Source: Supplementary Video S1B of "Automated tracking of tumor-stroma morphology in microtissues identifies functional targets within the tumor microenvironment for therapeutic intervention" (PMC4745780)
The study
The authors grow human prostate cancer cells together with cancer-associated fibroblasts (CAFs) in small three-dimensional gels of extracellular matrix, film them live for up to weeks, and develop software to measure both cell types.

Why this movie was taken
It belongs to a set comparing the same co-culture in Matrigel, collagen type I, or a 1:1 mixture; this one is probably pure collagen. LNCaP tumour cells are seen in phase contrast (grey); PF179T CAFs express GFP (green). Cells were seeded as single cells, about two tumour cells per fibroblast, in 2% serum. No inhibitor is mentioned for this set. Single panel, Incucyte FLR live imaging. The co-culture lasted 14 days; the methods give one image per well per hour, but no clock or scale bar is visible in the supplied frames.

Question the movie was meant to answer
How do the shape, position and arrangement of fibroblasts and tumour cells in this matrix compare over time, if they change at all?

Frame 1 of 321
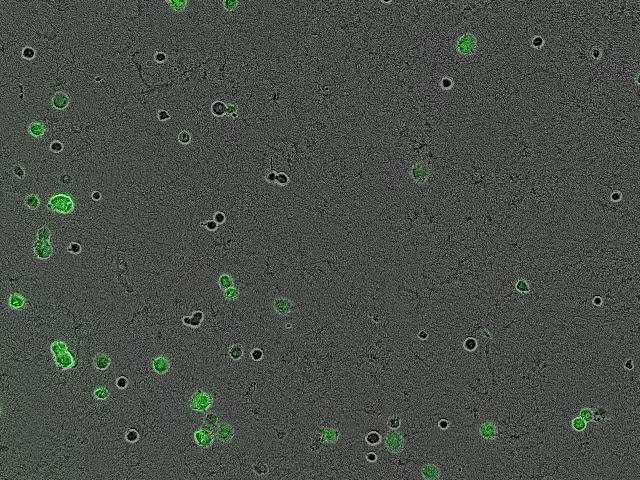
The co-culture pairs two partners that deal with matrix differently: LNCaP prostate tumour cells, unlabelled and seen by phase contrast, and PF179T fibroblasts, marked by GFP. In other collagen cultures, fibroblasts grip fibrils through integrins, extend actin-rich protrusions and pull with actomyosin, elongating, migrating and tightening the gel. LNCaP cells are less contractile and tend to stay rounded, holding to one another through E-cadherin and growing into clusters. Fibroblasts can also touch tumour cells, remodel the matrix around them and supply secreted factors. The movie asks how far this matrix, probably collagen I, lets each cell type spread, move and assemble.

At the start, both populations are still in their just-embedded state. Nearly all the fibroblasts are round, without long processes, so they have not yet built visible traction on the matrix. The tumour cells are compact, mostly single, with a few pairs or triplets that may be chance neighbours or recent divisions. Some fibroblasts already touch each other, and a few lie against unlabelled cells, but no organised mixed structure exists. Fibroblasts cluster unevenly across the gel, and GFP-positive cells look about as common as unlabelled ones here, so local partner ratios differ from the seeded 2:1. GFP brightness varies, through expression or depth in the gel.

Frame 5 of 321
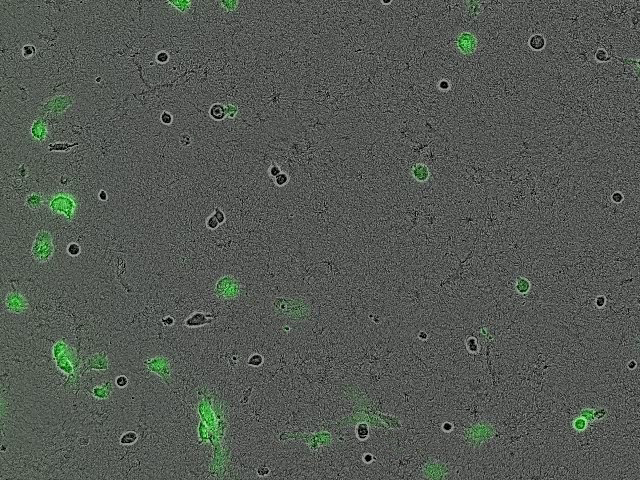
The fibroblasts are the first to engage the matrix. Over four frames, roughly four hours if the hourly rate holds, many go from round to broad or drawn-out, with GFP spread thin over a larger area. The large group near the lower edge fuses its outlines into an elongated mass, and fibroblasts beside it extend tapering processes, one of them next to a tumour cell. This probably reflects integrin adhesion and actin-driven protrusion. A touching fibroblast pair flattens into one broad, diffuse patch, so spreading goes on despite the contact; whether the two cells overlap or adhere isn't resolved.

Most unlabelled cells stay round. One pair tightens its contact, and a round cell toward the lower right becomes two-lobed by frame 5, probably dividing. A few change more: a small cluster stretches into a tapered body, then leaves a small round cell behind, and another cell becomes a spindle. These may be motile LNCaP cells or fibroblasts lacking visible GFP. Two dim GFP cells shrink and lose signal, through death or loss of focus. Bulk gel contraction is not evident.

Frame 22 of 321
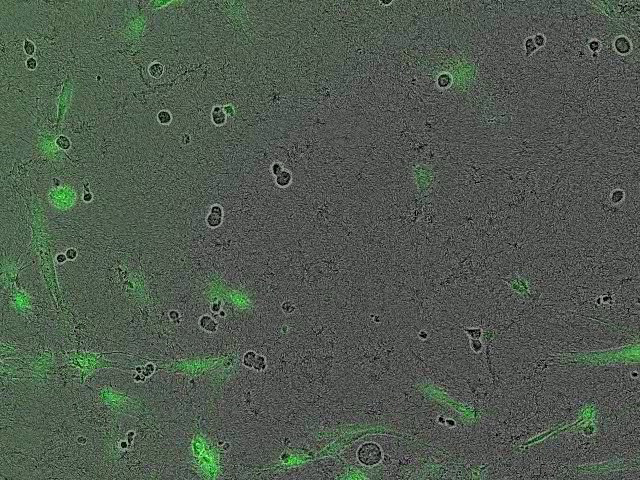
The fibroblasts are shifting from spreading to polarised migration, while the tumour cells stay almost where they were embedded. By frames 8 to 13 about half of the GFP-positive bodies are clearly elongated and the rest remain round or broad; in the lower-left group thin, straight processes run between fibroblast bodies. These links are dynamic: the one to the long spindle above is faint by now. Straight processes suggest actomyosin tension, but central tumour cells barely move, so any pulling is local. One bright fibroblast in the left group remains round.

Contact arises mainly through fibroblast movement: one near the top travels to a nearly stationary tumour cell. Several single tumour cells become doublets at different times, probably by division, and stay together. Beside the lower fibroblast strand, two unlabelled cells meet by frame 17 and come to share one large round outline, through compaction, fusion or swelling. From frame 18 a few others bleb heavily or break into small dark bodies. Some may be dying, but blebbing can also accompany division or pass, so their fate is open. The tapered unlabelled body noted earlier rounded up by frame 8, so its elongation was transient.

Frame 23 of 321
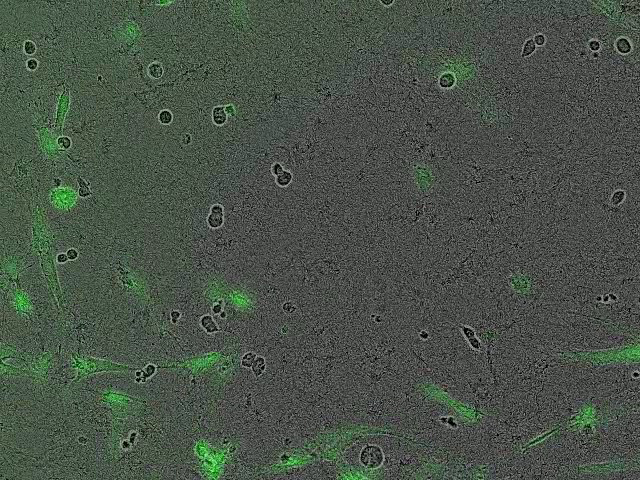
The fibroblasts are reorganising their polarity, keeping some contacts while dropping others within a single frame. In the lower-left group, the left fibroblast loses its clear leftward processes and becomes a wedge, broad behind and tapering toward a heavily blebbing tumour cell. The fibroblast on the far side also points a narrow process at this cell, which now lies between two tips and lengthens slightly along the line joining them. It hardly moves, so any pulls are weak, balanced or borne by the matrix. Actomyosin contraction with release of older adhesions would explain the wedge, though neither is labelled.

Near the lower right, another fibroblast body becomes rounder and its long process looks nearly cut off, through retraction or because it belongs to a second cell. A smaller GFP-positive cell above loses its fine processes.

Most unlabelled cells stay round and in place, but one beside the round left fibroblast turns angular. Right of centre, the two cells of an established tumour doublet draw out end to end into a spindle in one frame, with no fibroblast body beside them. LNCaP-like immobility therefore does not mean fixed shape, and some of this shape change is probably the tumour cells' own.

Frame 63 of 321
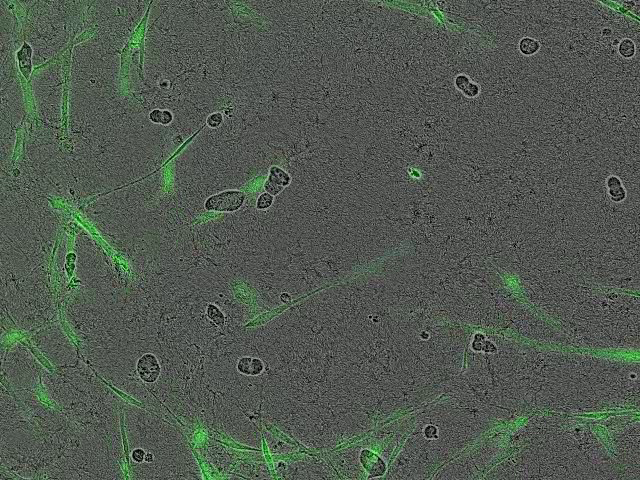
The fibroblasts now migrate as long spindles, repeatedly making and breaking contacts, while tumour cells grow into small clusters near where they were embedded. The round left fibroblast has spread and elongated, and a crossing meshwork of GFP-positive processes forms along the lower edge. The blebbing tumour cell once held between two fibroblast tips smooths by frame 24, becomes lobed by 33 after both tips leave, and is one compact rounded body by 36. It had not died, and its cohesion doesn't need the fibroblasts' grip; E-cadherin, which LNCaP cells express more strongly than PC3 prostate cells (PMC3568020), is the likely glue.

Near the top, a single tumour cell becomes a doublet as its fibroblast departs, probably by division. The doublet right of centre recoils within a frame or two from its stretched form, then grows into a small cluster.

Fibroblast contact does seem to reshape some tumour cells. At the left, two groups stretch along fibroblast strands. In the centre, a fibroblast arrives late between two clusters: one smooths into an ellipse, the other separates into two parts. Local traction or pushing could explain this, though the ellipse could also reflect compaction. Distant clusters hold position and the background texture stays in place, arguing against bulk contraction.

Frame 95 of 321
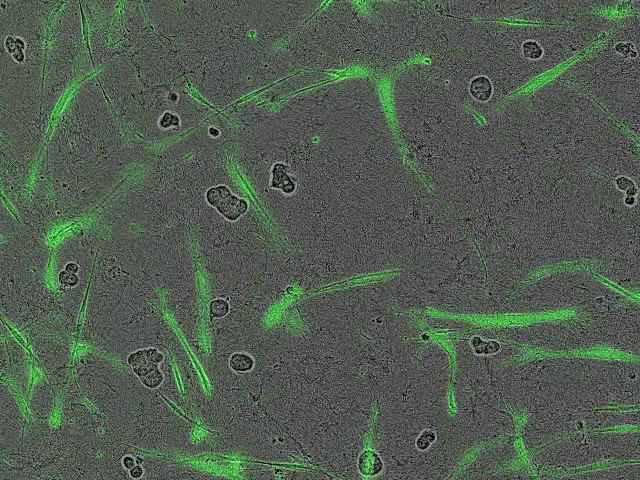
The fibroblasts are dispersing into matrix they had left empty, and contacts with tumour clusters reshape them only briefly. One fibroblast from the right side migrates across the open gel to the upper centre, drawing out a very long thin tail by frame 90, as expected if the front pulls before rear adhesions release. The crossing meshwork along the lower edge opens into more separate spindles.

The tumour cells answer like cohesive, elastic bodies. The smooth ellipse becomes lobed by frame 68, is drawn to a point at frame 84 with a fibroblast at its opposite end, then is lobed again by frame 90. Both groups stretched along left-hand strands also round up. Recovery favours transient traction, though active tumour-cell shape change could contribute. The neighbouring cluster I described as separating regroups into one compact body, so that split did not last.

The lower-left cluster enlarges and becomes lobed, probably by division. Two doublets compact into single smooth outlines, so outlines alone undercount cells.

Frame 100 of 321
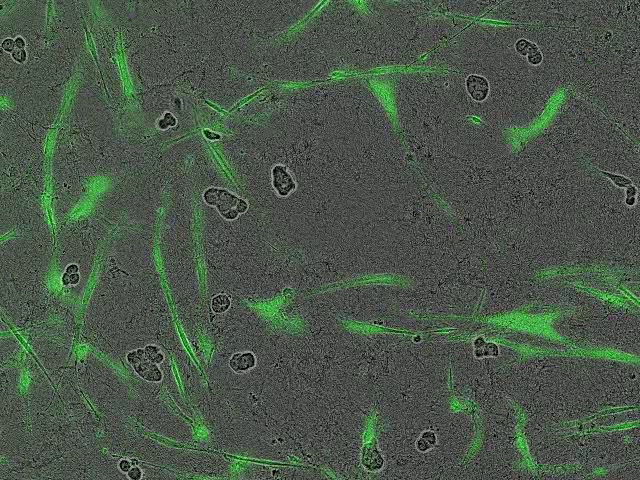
The fibroblasts are moving in a stretch-and-release cycle, with front and rear often out of step. Left of centre, one spindle advances its tip steadily across the gel while its rear barely moves, so the cell lengthens greatly. At upper right, another broadens at the front, then pulls in its rear and becomes short and thick. The bent GFP-positive mass at the left stretches, then parts abruptly into a compact body and one left beside a tumour triplet. These were probably two overlapping fibroblasts, or one that divided; the triplet hardly moves.

The tumour cells remain local. At upper right, a round one elongates, then becomes a doublet, probably by division. The central cluster smooths from pointed to elliptical with no visible fibroblast touching it, so I should give intrinsic compaction more weight than before. The pair beneath the right-hand strand turns angular where fibroblasts crowd it, so local force remains plausible there. At the far right, an unlabelled cell becomes a spindle and stays so; its identity is uncertain.

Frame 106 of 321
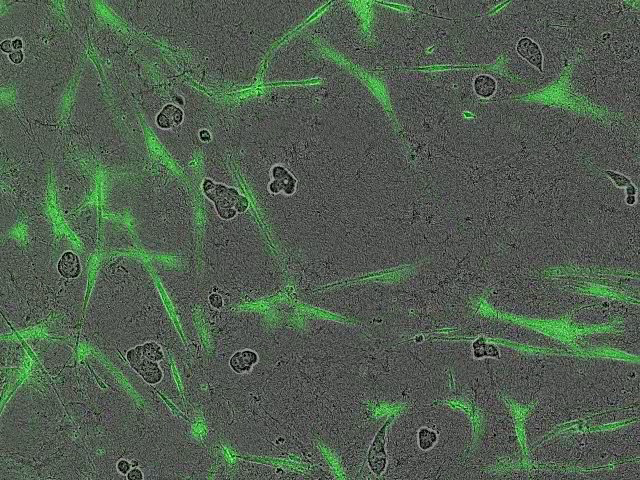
The fibroblasts are turning from simple spindles into branched cells, as expected when several protrusions compete before one front wins. At the left, a compact body spreads sideways toward a descending fibroblast by frame 103, then becomes multi-armed. Below it, the long spindle pulls in its upper end and meets a neighbour, forming an arch by frame 104. At upper right, the short, thick fibroblast swings toward a round tumour cell, then spreads into a three-pointed shape and moves off, barely displacing it.

The tumour cells give mixed evidence about force. Near the lower edge, a round unlabelled cell becomes a teardrop from frame 103, drawn out toward the fibroblast it had touched; adhesion and pulling probably explain this, though its own protrusion could too. Yet the left triplet compacts at frame 101, before its fibroblast withdraws, and the central ellipse becomes three-lobed without visible contact. This supports intrinsic cycles of tightening and loosening, probably through changing cortical tension and cell-cell adhesion. Clusters still hold their places.

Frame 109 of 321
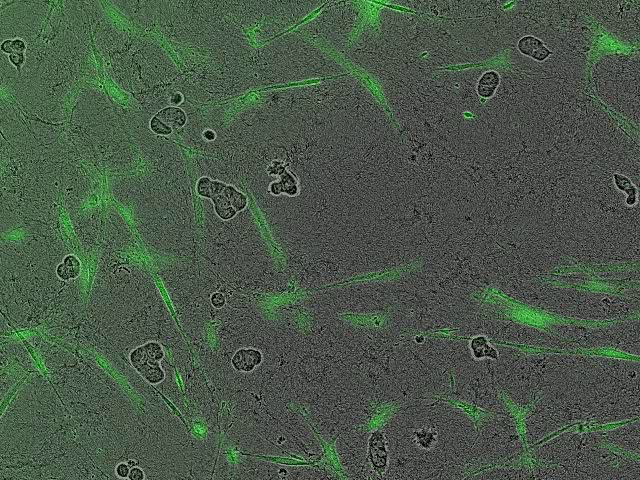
Two tumour groups now show surface break-up as well as changing shape. In the three-lobed central cluster, the upper lobe turns granular by frame 108 while the others persist. A smooth unlabelled cell or pair near the lower edge turns ragged within one frame at 109. No fibroblast visibly touches either. Apoptosis is possible, but vigorous blebbing in living cells would look the same at this resolution, and a heavily blebbing tumour cell early in this co-culture recovered within a few frames, so a single ragged frame doesn't settle their fate.

Force remains plausible elsewhere: the larger cluster to its left is drawn to a point at frame 107 as a fibroblast tip arrives close by, then smooths by 108, probably by elastic recoil. The lower teardrop also shortens by 108 with its fibroblast still beside it, so contact alone doesn't sustain stretching.

The three-pointed fibroblast at upper right resolves into a body moving outward with a thin trailing process, and the central branched group separates into spindles. Dimmer GFP on the left coincides with rising background, so it needn't mean lost expression.

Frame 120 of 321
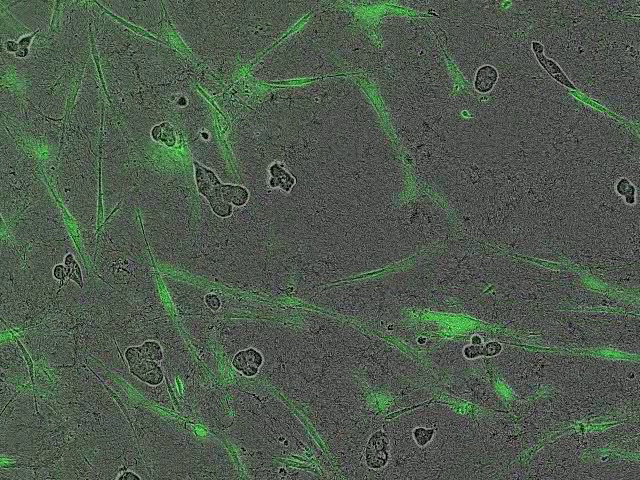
The fibroblasts are probably now pulling on tumour cells at contacts, but cohesion can reverse the change. At lower right, the tumour group lengthens along a fibroblast strand by frame 113 and separates by 115, one cell drawn into a teardrop on the strand. By 118 that cell rounds, and by 120 the group is together again. Adhesion to the fibroblast or its strand probably competes with tumour cell-cell adhesion.

The strongest case for pulling is at upper right: a fibroblast passes the doublet, and between frames 118 and 120 the doublet becomes a long spindle joined end-to-end with it, nearly five times longer than wide where it had been about one and a half. In other carcinoma co-cultures, E-cadherin on tumour cells binds N-cadherin on fibroblasts strongly enough to bear force (PMC5497824). Background texture nearby stays in place, though it may lie in another plane; active tumour elongation could contribute. The cluster left of centre also draws to a point toward a spreading fibroblast.

Fibroblasts extend into the empty centre and form long bands below it, probably by aligned migration.

The ragged tumour cell near the lower edge is largely smooth-edged again by frame 111 and three-lobed at 114, so it had blebbed and recovered, possibly with a division.

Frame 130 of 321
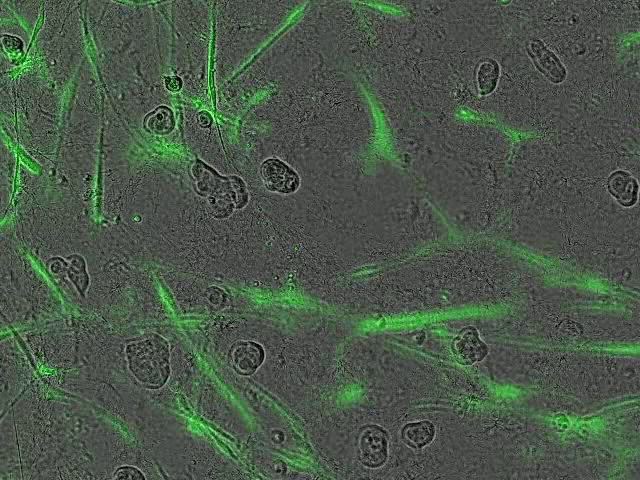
Tumour groups stretched near fibroblasts are recovering once the contact is lost, which strengthens the case for pulling. At upper right, the fibroblast separates from the end of the doublet between frames 122 and 124; the doublet then shortens and thickens over several frames, from more than four times longer than wide at 122 to under three by 127, and is a blunt oval by 128. Recovery this gradual suggests viscoelastic relaxation plus active cortical tension, not simple elastic recoil. By contrast, the lobed cluster left of centre keeps a point toward the fibroblast spread beside it, consistent with continued tethering. The lower-right group compacts into one body by frame 125 although fibroblasts remain close, so cohesion prevails there. The apparent swelling of tumour cells from frame 128 coincides with a focus change, so I don't read it as growth.

The fibroblasts keep repolarising. The broad one above that group draws out into a long, straight spindle by 123. At the left, a descending tip meets a vertical spindle at 127, then withdraws by 130, possibly contact inhibition of locomotion. The upper-central strand shortens into a wedge.

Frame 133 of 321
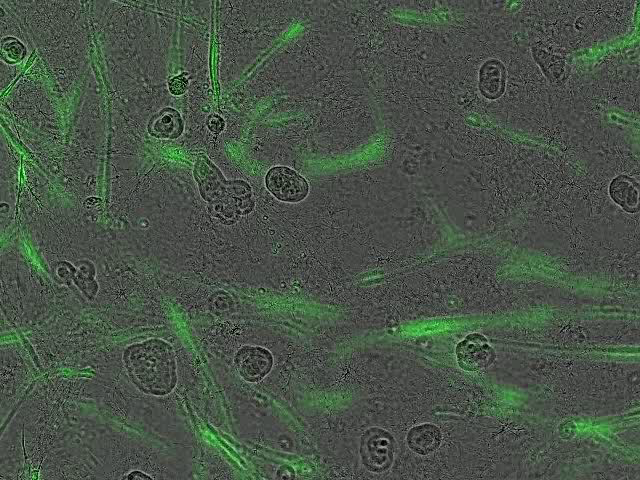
A fibroblast in the upper centre is repolarising: it turns roughly a right angle in three frames, apparently by growing a new front before giving up the old axis. Its wedge sends out a sideways arm at frame 131, the arm reaches toward the compact elliptical tumour cluster by 132, and the former upper process is nearly gone by 133. Local actin protrusion followed by rear retraction would explain this. A cue from the tumour cells is possible, but one turn cannot show it. The ellipse itself stays smooth.

At upper right, the tumour doublet that had relaxed to an oval tapers again by 132 as another fibroblast comes in beside it, then looks angular. That fits renewed contact force.

The lobed cluster left of centre gives up its point by 131 and shows separate blunt lobes in the sharply focused frame 132, although the spread fibroblast is still close by. Proximity alone therefore doesn't keep it drawn out: the adhesion may have let go, or the cluster pulled itself round. Frame 133 is defocused, so its blurred outline says nothing reliable about shape or size.

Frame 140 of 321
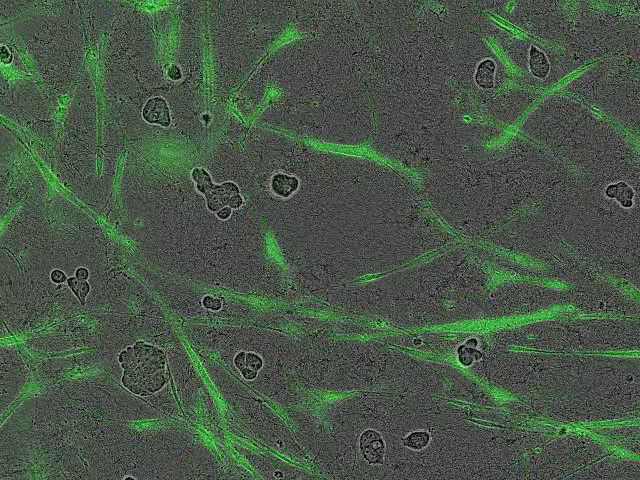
The fibroblasts are linking end to end across the open centre, probably by using each other's processes as guides. The upper-central fibroblast is touched at its outer corner by a thin process from the branched cell below at frame 135; it broadens there by 137, then advances along that process through 140. Contact guidance, or adhesion and tension along shared matrix, would explain this. Its new front leads away from the elliptical tumour cluster, weakening my suggestion of a tumour cue. On the left, another long fibroblast tip joins the lower spindles in a near-continuous diagonal band.

A smaller GFP-positive cell passes between the two central clusters by 135 and enters the gap, barely displacing either. The lobed cluster left of centre draws its upper lobe to a point at 136 to 138, toward an out-of-focus fibroblast spread above it, then rounds, another reversible deformation. At upper right, the doublet draws a point to a fibroblast lying across its tip at 137 and shortens as the fibroblast glides on by 140. Sharper focus from 134 makes tumour cells look smaller and shows the lower-left cluster to be many-celled, so this isn't shrinkage.

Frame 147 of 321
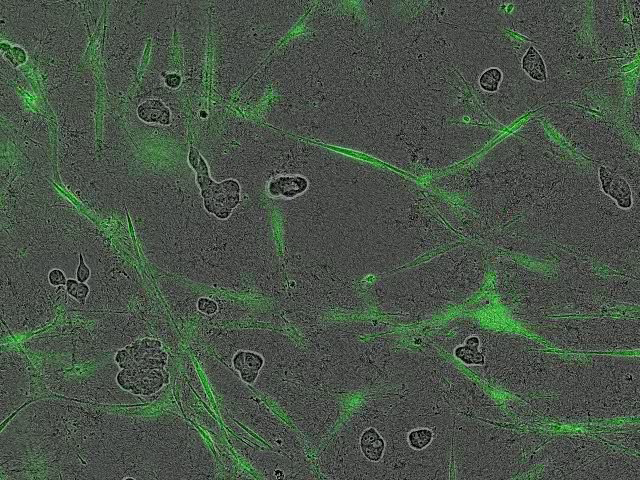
The tumour cells now give some evidence for shaping themselves, while the fibroblasts keep joining into networks. In the left triplet, the upper cell grows a thin spike from frame 145 as the lower one blunts its point, with the nearest visible fibroblast several cell widths away. This suggests active protrusion, though pull through the matrix is possible. Other points are less clear. The lobed central cluster draws its upper lobe into a long taper by 145, but the tip runs toward an out-of-focus fibroblast, then blunts by 147. The far-right cluster extends a point from 144 to 146 before any visible contact, yet aims it at an advancing fibroblast; the cluster shortens at 147 as the fibroblast's tip comes up to it. A tumour protrusion toward the fibroblast, or tension through the gel between them, would both fit.

At upper right, a fibroblast steadily extends until it meets the upper-central fibroblast by 147, forming a junction. The long lower-right spindle withdraws and broadens between 143 and 145, near a process from the branched cell above, into a three-armed mass. Rear retraction plus overlap or adhesion would explain this; fusion cannot be shown.

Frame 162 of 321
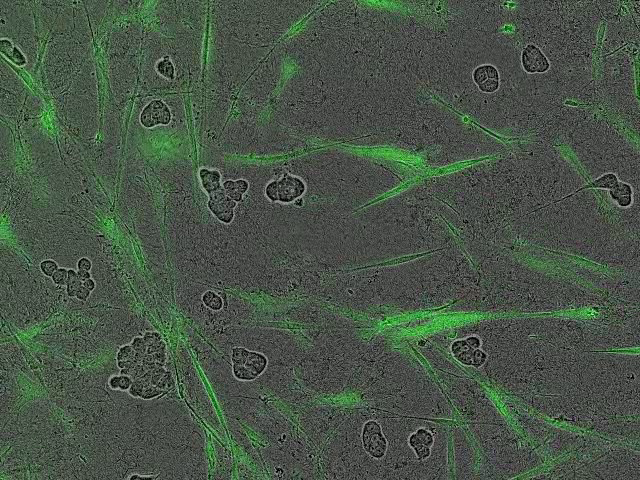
The fibroblasts are resolving branched contacts into parallel spindles, which fits overlapping separate cells better than fusion. The three-armed mass stretches its upper arm toward the junction above by frame 152, loses most of it by 159, then lies along its horizontal axis as closely apposed bodies. Protrusion competition and mutual alignment would explain this. At the upper junction, one fibroblast slides across its neighbour: its lower-left end emerges by 152 while its outer end withdraws, so contact doesn't stop it. A smaller one moves up through the gap between the central clusters.

Tumour clusters become more lobed, probably by division plus loosening of earlier compaction, though focus affects visible borders. The left triplet withdraws its spike and becomes a branching chain of small round cells. The central cluster loses its long taper by 155.

At the far right, a fibroblast slides up against the tumour cluster from frame 149, and by 157 a tumour cell draws out into a taper exactly where this fibroblast crosses a thin line without visible GFP. The taper then continues into the line. Adhesion to the fibroblast, to a taut fibre or fine cell process, or to both, would explain it; active protrusion along the line is also possible.

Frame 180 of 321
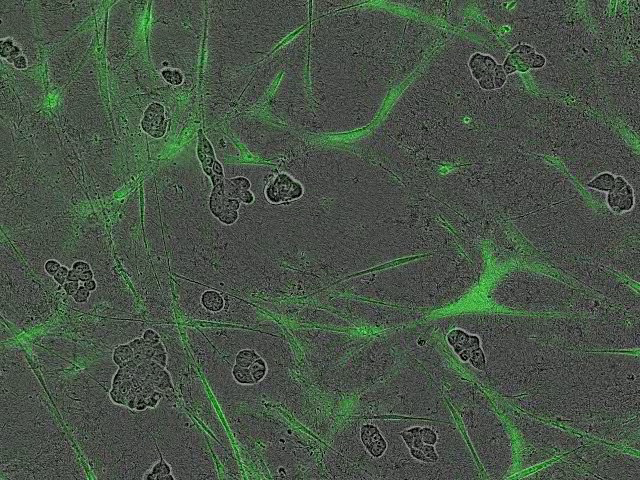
Fibroblasts are changing direction by growing sideways fronts, then giving up part of the old axis. The lower-right spindle starts a small bud by frame 174, makes it a broad arm by 177 and meets neighbouring fibroblast processes by 180, while its left end shortens. Local actin protrusion with rear adhesion release would explain this. At the upper junction the two fibroblasts part by 168; one leaves and the other turns upward, lengthening into an arc.

Two tumour groups at upper right, long separate, come to touch by 180. A fibroblast overlies the outer group from about 172 and lies in the junction as they meet. Fibroblast pulling or tumour spreading could close the gap, so clusters may grow by meeting as well as dividing. The central cluster's upper lobe stretches into a chain along a fibroblast strand, consistent with adhesion to it.

At the far right, the tumour taper shortens between 165 and 168, just as the fibroblast that crossed its tip withdraws, while the thin line remains. It points again by 180 as a fibroblast returns to the same spot. This timing ties the taper to the fibroblast more than to the line, which is probably a retraction fibre, matrix bundle or another cell's process.

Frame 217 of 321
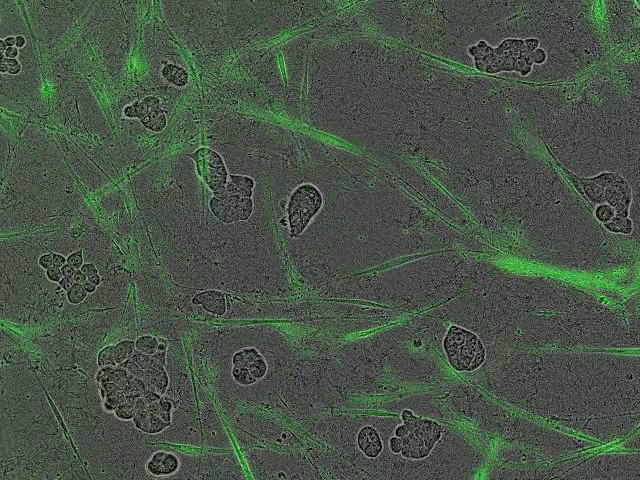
The large branched fibroblast at lower right gives up one of its competing fronts and draws out rightward. It keeps three arms through frame 205 while the rightward one lengthens; by 211 the left arm thins sharply, and by 217 the cell is one thick spindle. Slow front growth followed by quicker rear release fits adhesion turnover under actomyosin tension.

The two upper-right tumour groups join by 192 and remain one continuous cluster along a fibroblast strand, so meeting does enlarge clusters; E-cadherin probably holds them. Growth elsewhere more likely reflects division: the many-lobed lower-left cluster covers about one and a half times its frame-180 area by 217.

At the far right, a fibroblast lies along the tumour cluster's flank from about 183, and by 193 the cluster is a triangle with points up and down that strand. It points mainly downward at 205 to 211, then toward the fibroblast's upper part by 217. This coupling favours adhesion and traction. Yet the lower-right group compacts into a smooth oval by 217 with fibroblasts nearby.

The central cluster's chain shortens into a broad lobe with the fibroblast strand still beside it, so contact alone doesn't hold it stretched.

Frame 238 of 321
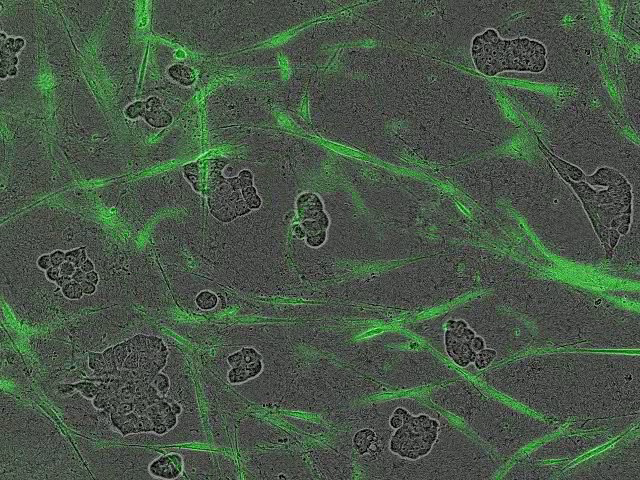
The far-right tumour cluster, already drawn out along its fibroblast, loosens and spreads further between opposing points. A gap opens inside it by frame 221, a lower point lengthens by 231, and by 238 it is a broad triangle, its upper tip still meeting the fibroblast. Traction and adhesion there probably drive part of this. A fine GFP-positive strand runs along this flank to the lower tip at 219 to 221, but none is clear at the tip from 231, so active tumour protrusion, an unseen attachment or an adhesion left from earlier contact must also be considered. The large lower-left cluster also grows a jagged projection that persists from about 227, suggesting local spreading, while the joined upper-right cluster compacts.

At lower right, a fibroblast process reaches the oval tumour group by 227, and cells bulge out on that side by 231 and remain lobed. Contact may loosen local cohesion, although the teardrop in the centre also becomes lobed.

The large lower-right fibroblast bridges leftward to a neighbour by 227, then the link breaks by 231. Its rightward polarity is therefore not fixed.

